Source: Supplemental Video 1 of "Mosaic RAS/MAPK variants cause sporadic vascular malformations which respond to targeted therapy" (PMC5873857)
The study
The authors sequence tissue from children with VMs, then test variants in cultured cells and in zebrafish. One-cell embryos are injected with human BRAF or MAP2K1, wild-type or mutant, under the endothelial fli1a promoter, giving mosaic expression in vessels.

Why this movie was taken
It compares live zebrafish before and after drug treatment. There are six brightfield panels: top row 2 days post fertilization (dpf), bottom row 4 dpf; columns, left to right, uninjected control, VM phenotype + DMSO, VM phenotype + BRAF inhibitor. The VM fish are presumably BRAF V600E-injected; the panels do not name the transgene. The inhibitor is vemurafenib (0.1 µM, from 2.5 dpf after first imaging, refreshed daily). There is no fluorescent marker. Under each panel, a still drawing has a dashed box around the posterior body and tail, apparently the filmed region; its red arrows and wording are the authors' annotation, not data. Fish are anaesthetised in agar. Frame interval and scale are not given.

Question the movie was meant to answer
How does blood move through the tail vessels in each group at 2 and 4 dpf, and does it differ between DMSO and inhibitor?

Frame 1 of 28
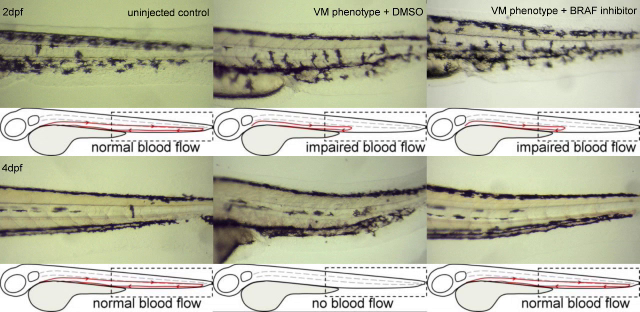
The zebrafish tail carries a simple blood loop: the heart drives red cells tailward through the dorsal aorta and caudal artery beneath the notochord, and near the tail tip they turn into the caudal vein and its ventral plexus and run back toward the heart. Endothelial cells line this loop and normally use RAS/MAPK signalling in controlled bursts to grow and to keep artery and vein separate. BRAF V600E, presumably expressed here in scattered endothelial cells, signals without upstream input. In a malformed bed, an abnormal artery-to-vein connection could return blood early and starve the distal tail. Vemurafenib blocks the mutant kinase, so the experiment asks whether the defect still depends on its signalling after 2.5 dpf.

One still cannot show flow, and the unlabelled vessels are partly hidden by pigment; moving red cells will be the evidence. The frame does show body state. At 2 dpf, all three fish carry branched melanophores, many scattered around the vessel region. By 4 dpf these cells form narrow stripes in the control and inhibitor-treated fish, whereas the DMSO fish has a bent tail and a broad, ragged ventral stripe, so its ventral tissue is disturbed, possibly around malformed vessels.

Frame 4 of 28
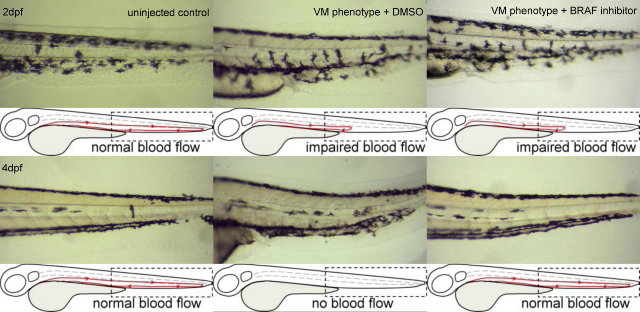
Blood is moving in five of the six tails, and how far it reaches already separates the fish. In both controls, red cells stream tailward in the caudal artery beneath the notochord and headward in the caudal vein; at 4 dpf they cover about a quarter of a muscle segment per frame in the artery and a tenth in the vein. The 4 dpf inhibitor-treated fish carries the same loop to near the tail tip, with red cells also passing along intersegmental vessels. In the 2 dpf fish later given inhibitor, moving cells fill only the front third or so of the filmed tail, rounding a ventral bend just behind the yolk extension. The 2 dpf DMSO fish moves blood more slowly. The 4 dpf DMSO tail shows no comparable stream.

Melanophores stay fixed, so these are cells passing pigment. An early turn-back is what an artery-to-vein shunt would produce; in other zebrafish, mosaic endothelial activation of this pathway fuses the aorta with the caudal vein (PMC11564399). The vessel walls are unlabelled, so the connection itself is inferred.

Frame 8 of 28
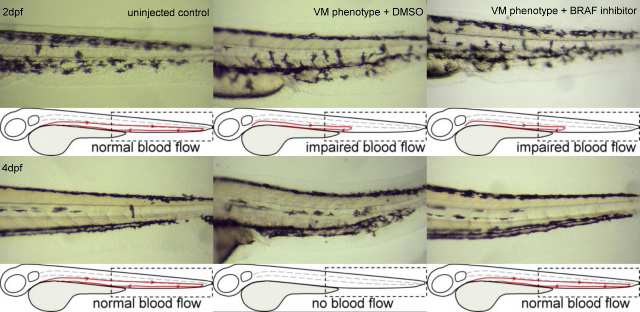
Both VM fish, still undrugged at 2 dpf, circulate blood abnormally near the vent. In the fish later given inhibitor, red cells keep running along the artery above the yolk extension and around a ventral bend just behind it, whereas the last 60% of the filmed tail shows only fixed pigment. In the fish later given DMSO, arterial cells advance tailward only about a tenth as far per frame as in the control, and clusters of red cells shift slowly in the ventral plexus behind the yolk extension.

The control beside them sends cells to near the tail tip and back, so the distal gap is not a limit of the view. An abnormal connection at the bend probably gives blood a low-resistance way home before it reaches the distal tail. Crowded, slow cells in the plexus of the DMSO fish fit a widened or poorly drained venous bed. Melanophores also crowd this ventral tissue in both fish, but pigment cells are not endothelium and cannot show the connection.

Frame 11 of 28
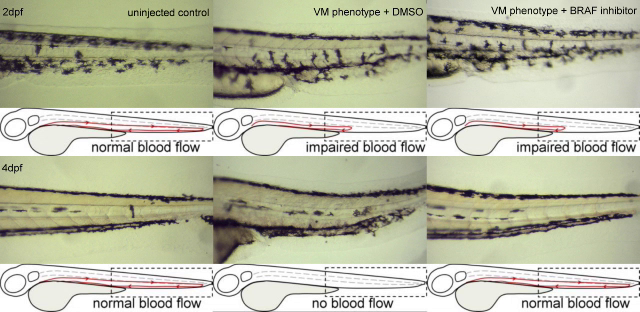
Circulation at 4 dpf separates the DMSO fish from the other two. Red cells stream steadily through the caudal artery and vein of the control and the inhibitor-treated fish. In the DMSO tail no stream appears; faint specks in the line of the artery have crept tailward since the first frame, at less than a tenth of the control's arterial advance per frame, while pigment cells nearby have not moved. Blood there is near-stalled, not flowing normally.

In the 2 dpf control, arterial and venous cells continue in opposite directions, so the flow does not depend on age alone. The DMSO tail keeps its notochord and trunk muscle despite the loss. In other work, zebrafish embryos this small get enough oxygen by passive diffusion (PMC5054008) to survive several days without circulation (PMC7554775). Surviving tissue therefore cannot be taken as a sign of perfusion, and here the two clearly part company.

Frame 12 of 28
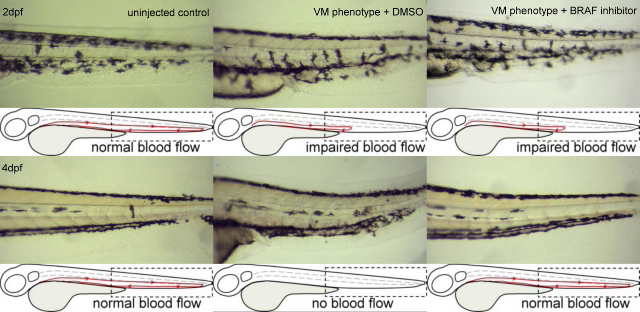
The heart's pulse shows in the 2 dpf DMSO fish. Its arterial red cells nearly stop during this one step, while cells in its ventral vein still edge headward. A pause confined to the artery fits the gap between heartbeats, with the vein smoothing the pulse. Elsewhere the pattern holds: full loops in both controls and the 4 dpf treated fish, a short loop in the 2 dpf fish later given inhibitor, and no stream in the 4 dpf DMSO tail.

Two timescales are at work. Red cells move within a frame, whereas endothelial cells take hours to migrate or rebuild a connection, so no vessel should remodel within one clip. Any drug effect must be read between the rows, and there the treated fish goes from a short loop to a full one. In zebrafish with another RAS-pathway variant, inhibiting MEK from 2 to 4 dpf shrank existing lesions (PMC11564399), so two days is enough for a formed malformation to regress. Whether this vessel regressed or was rerouted is not visible.

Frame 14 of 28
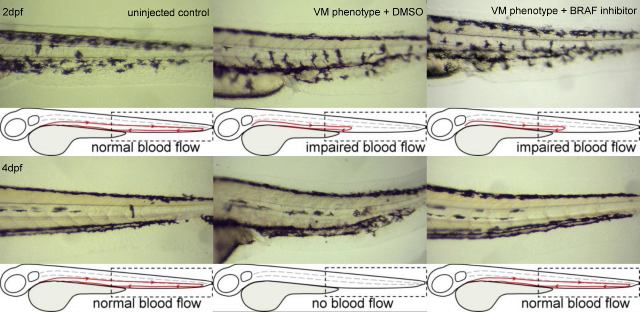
The arterial blood of the 2 dpf DMSO fish surges tailward again after its pause, so the heart is still driving it. Since the first frame this artery has nearly stopped every third step, while its vein has shown no such rhythm. In other zebrafish at 52 hours, caudal flow is pulsatile and the heart beats about twice a second (PMC2664803). If each surge here is one beat, the movie runs at roughly six frames a second, but sampling this coarse could disguise a faster rhythm.

A shunt and a weak heart predict different patterns, and both have some support. In the 2 dpf fish later given inhibitor, lively movement near the yolk extension with an empty distal tail is the pattern expected from a shunt. In the DMSO fish, arterial cells are already slow ahead of the plexus, so weak pumping, high resistance or diversion farther forward may also contribute. The heart is outside the field, so this cannot be settled.

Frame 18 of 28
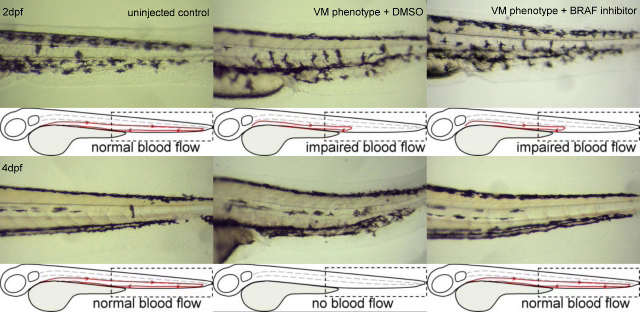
The two VM fish have visibly different flow defects at 2 dpf. In the fish later given inhibitor, red cells keep moving along the artery and through the ventral bend behind the yolk extension, and none can be seen travelling beyond it. In the fish later given DMSO, blood is slow but not confined: arterial cells creep tailward past the crowded plexus, and a thin ventral stream creeps headward from near the tail tip. Both contrast with the control's fast, complete loop.

Such variation is expected of mosaics. Injected DNA is inherited unevenly as the embryo divides, so each fish probably expresses the mutant kinase in a different set of endothelial cells. One bypass may therefore take nearly all the blood while another leaves a slow path open. By 4 dpf the order has reversed, since the treated fish carries a full loop and the DMSO fish almost none. That makes a milder starting lesion a weaker explanation for the treated fish's recovery, although one fish per group cannot exclude it.

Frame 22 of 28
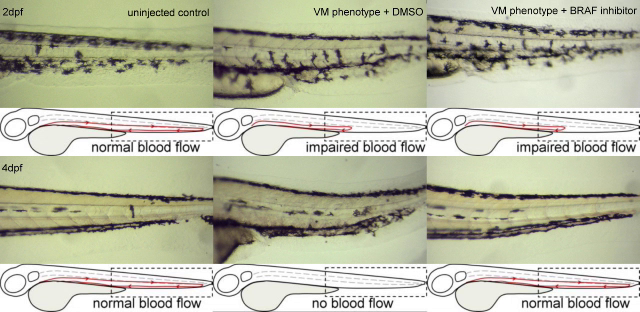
The 4 dpf inhibitor-treated fish keeps a complete tail circulation: red cells run tailward beneath the notochord, return in the ventral vein and cross the flank in intersegmental vessels, much as in the control. The DMSO tail beside it still shows no stream. In the treated fish's own 2 dpf panel the short loop continues, while a slight movement of the whole tail makes pigment edges tremble farther back.

Mosaicism also matters for how the drug could act. In other cells, vemurafenib blocks BRAF V600E, which signals as a monomer, but can raise ERK signalling in cells with normal BRAF by promoting active RAF dimers. A mosaic vessel contains both kinds of endothelial cell, so 0.1 µM would probably need to quiet the mutant cells without overstimulating their neighbours. Open, regularly spaced vessels and a straight tail fit a tolerated dose. Without a drug-treated uninjected fish, and with ERK activity unmarked, selectivity is untested here.

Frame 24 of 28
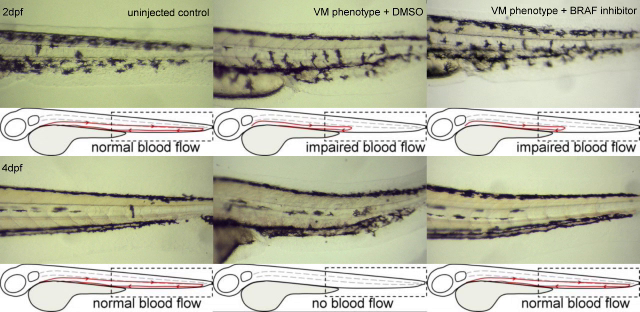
Flow keeps its pattern in each tail, and the patterns largely agree with the authors' drawings. The controls and the 4 dpf treated fish have full loops, and the 2 dpf fish later given inhibitor still has its short one once a brief tremor of the whole tail settles. Two details are finer than the drawings. The 2 dpf DMSO fish has slow movement beyond its drawn turning point, and the 4 dpf DMSO tail, labelled as having no flow, has had a barely perceptible tailward creep.

Feedback between flow and endothelium could link the two DMSO stages. In the zebrafish caudal vein, the branch with weaker flow narrows and loses perfusion, yet lowering flow everywhere leaves extra vessel loops unpruned (PMC8318303). Persistent mutant signalling could therefore turn sluggish flow into near-arrest where one path outcompetes another, while general slowing could preserve abnormal connections. Early inhibition would probably work best while distal vessels still had a lumen to refill. Neither lumen size nor shear is visible here.

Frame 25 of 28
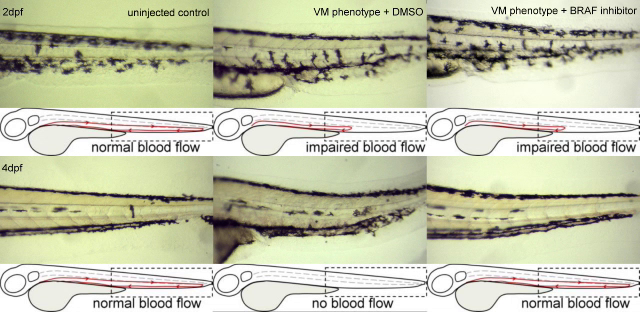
The 4 dpf inhibitor-treated fish keeps its circulation: red cells in the ventral vein advance headward in this step as before. All six tails brighten together although they were filmed separately, so that flash is not biological; it masks weak movement in this step. The controls' arterial and venous cells also advance in their usual directions.

The treated fish's intersegmental vessels, which carried red cells up to this point, add something the main loop cannot. Cells in some moved dorsally and in others ventrally, as expected when arterial and venous branches both connect to the axial vessels. In other zebrafish work, these vessels sprout from the aorta along segment boundaries at about 1 dpf and most carry blood by 2 to 3 dpf. Vemurafenib, begun at 2.5 dpf, therefore probably acted on a vessel plan already laid down, letting existing branches fill more than building new ones. Their walls are unlabelled, so earlier bloodless tubes cannot be excluded or confirmed.

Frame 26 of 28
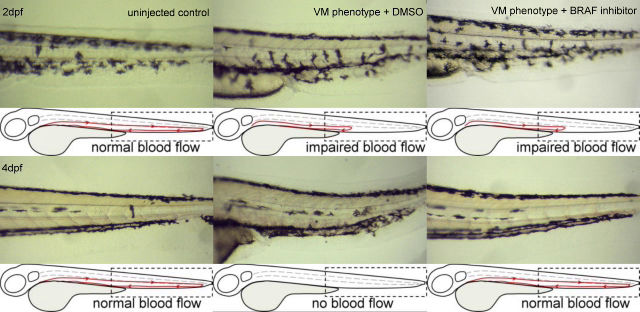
The 4 dpf inhibitor-treated fish still circulates blood through artery, vein and intersegmental vessels as the flash subsides, and the 4 dpf control does the same. The DMSO tail shows no stream. The 2 dpf control shifts and blurs as a whole, so its vessels cannot be judged in this step.

The disordered ventral stripe of the DMSO fish could arise in two ways. Melanophores come from neural crest, and in other work BRAF V600E placed directly in zebrafish melanocytes causes nevus-like overgrowth. Here the fli1a promoter should mostly confine the kinase to endothelium, although it is also active in some cranial crest. Distorted tissue around abnormal, near-stalled vessels is therefore probably the simpler cause, with stray expression in pigment cells less likely. The treated fish has both orderly pigment and moving blood. Pigment alone could not show that its vessels had recovered, but the red cells do show that they carry blood.

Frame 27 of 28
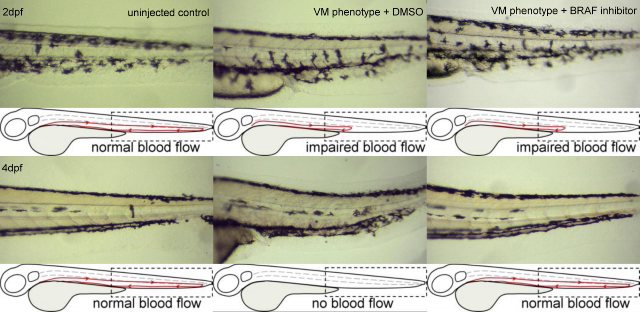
Red cells continue around the loop of the 4 dpf inhibitor-treated fish, and the 4 dpf DMSO tail remains without a stream. In the 2 dpf control, melanophores, notochord and fin-fold edge shift slightly together, as a small movement of the whole tail would produce. Its flow is hidden in this step, which does not mean that it has stopped.

This footage reports red cells, not plasma. In other zebrafish work, a vessel can be open and carry plasma while few red cells enter it, so an apparently bloodless tail could mean a blocked lumen, an upstream shunt or few circulating cells. The 2 dpf fish later given inhibitor helps choose: its red cells have been plentiful in the short loop near the yolk extension and absent beyond it, whereas a shortage should thin the blood everywhere. A shunt, perhaps with a blocked or collapsed distal vessel, is the better fit. For the 4 dpf DMSO fish, where little moves anywhere in view, these causes remain open.

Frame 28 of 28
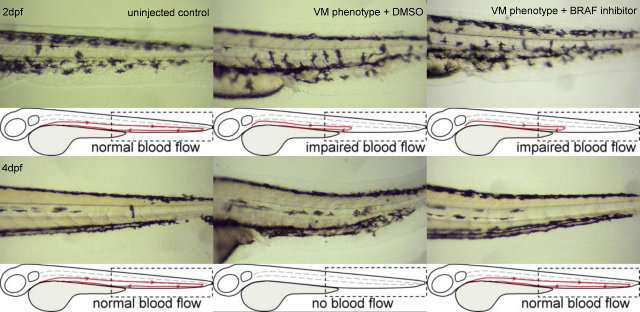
Blood is still circulating through the 4 dpf inhibitor-treated fish at the end, including vein and intersegmental vessels, while the DMSO tail shows no stream. The 2 dpf fish later given inhibitor still has movement only near the yolk extension. A small movement of the whole tail hides the step in the 2 dpf control, which flowed clearly earlier.

The flow difference at 4 dpf is matched by tissue state. The DMSO fish's dorsal melanophores have formed a compact stripe, while its ventral ones remain broad and ragged. A general delay should affect both, so a local disturbance near the caudal vessels is probably the better explanation, though the bent tail could contribute. The treated fish combines a full red-cell loop with an orderly ventral stripe, which fits a defect that still depended on BRAF signalling after 2.5 dpf. Labelled endothelium would show whether a shunt closed, and more fish would show how often this happens.

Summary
The heart drives red cells tailward through the caudal artery, and the caudal vein and its plexus return them. Mutant BRAF, presumably expressed here in scattered endothelial cells, could connect artery to vein too early, and vemurafenib could relieve this by quieting that signal.

Melanophores, notochord and muscle segments stayed in place apart from small whole-tail movements, while red cells moved past them. Both controls had complete loops, tailward in the artery and headward in the vein. At 2 dpf, before any drug, both VM fish were abnormal. One had lively flow only near the yolk extension. The other, later given DMSO, had slow arterial flow, crowded cells in the ventral plexus and a thin, slow stream farther back.

By 4 dpf the fish with the short loop, now treated, had a full loop and blood in its intersegmental vessels. The DMSO fish had no stream, only a barely perceptible creep. It also had a bent tail and a broad, ragged ventral stripe, whereas the treated fish looked close to control. This fits a defect that still depended on BRAF after 2.5 dpf.

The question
Blood flow does differ between DMSO and inhibitor. In the 4 dpf control, red cells advanced about a quarter of a muscle segment per frame in the artery and a tenth in the vein. The treated fish had similar vein flow, slightly slower, and a full loop. In the DMSO fish, specks in the line of the artery crept at less than a tenth of the control's pace. At 2 dpf, visible flow in the fish later treated ended within about the first 40% of the filmed tail, and arterial cells in the fish later given DMSO advanced about a tenth as far per frame as in the control.

The authors' labels are therefore largely supported, with two refinements: slow blood passes beyond the turning point drawn for the 2 dpf DMSO fish, and "no blood flow" at 4 dpf is better read as near-arrest. Comparing speeds assumes that the panels share a frame rate and scale, which are not given. Only one fish represents each group, and unlabelled vessels do not show a shunt directly.

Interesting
First, the two VM fish had different defects before treatment: a short, lively loop in one and slow flow through most of the tail in the other. Mosaic expression in different endothelial cells could explain this. I am confident of the difference but not of the cause. Labelled endothelium and transgene, with fish scored and then randomised to treatment, would test it.

Second, arterial blood in the 2 dpf DMSO fish nearly stopped every third frame, while its vein showed no such rhythm. This is probably the heartbeat, so the heart was still pumping, though weak output could add to the slow flow. I am fairly confident of the rhythm but less sure of its true rate because sampling is coarse. Filming heart and tail together at a known, higher rate would test it.

Third, the 4 dpf DMSO fish has a compact dorsal stripe but a ragged ventral one beside near-stalled vessels. Abnormal vessels may locally disturb melanophores; stray transgene expression in pigment cells is an alternative. Its dorsal stripe was already tighter than the others at 2 dpf, so stage or viewing angle may also differ. I am confident of the pattern but unsure of the cause. Labelling endothelium, transgene and melanophores together in stage-matched siblings would test it.

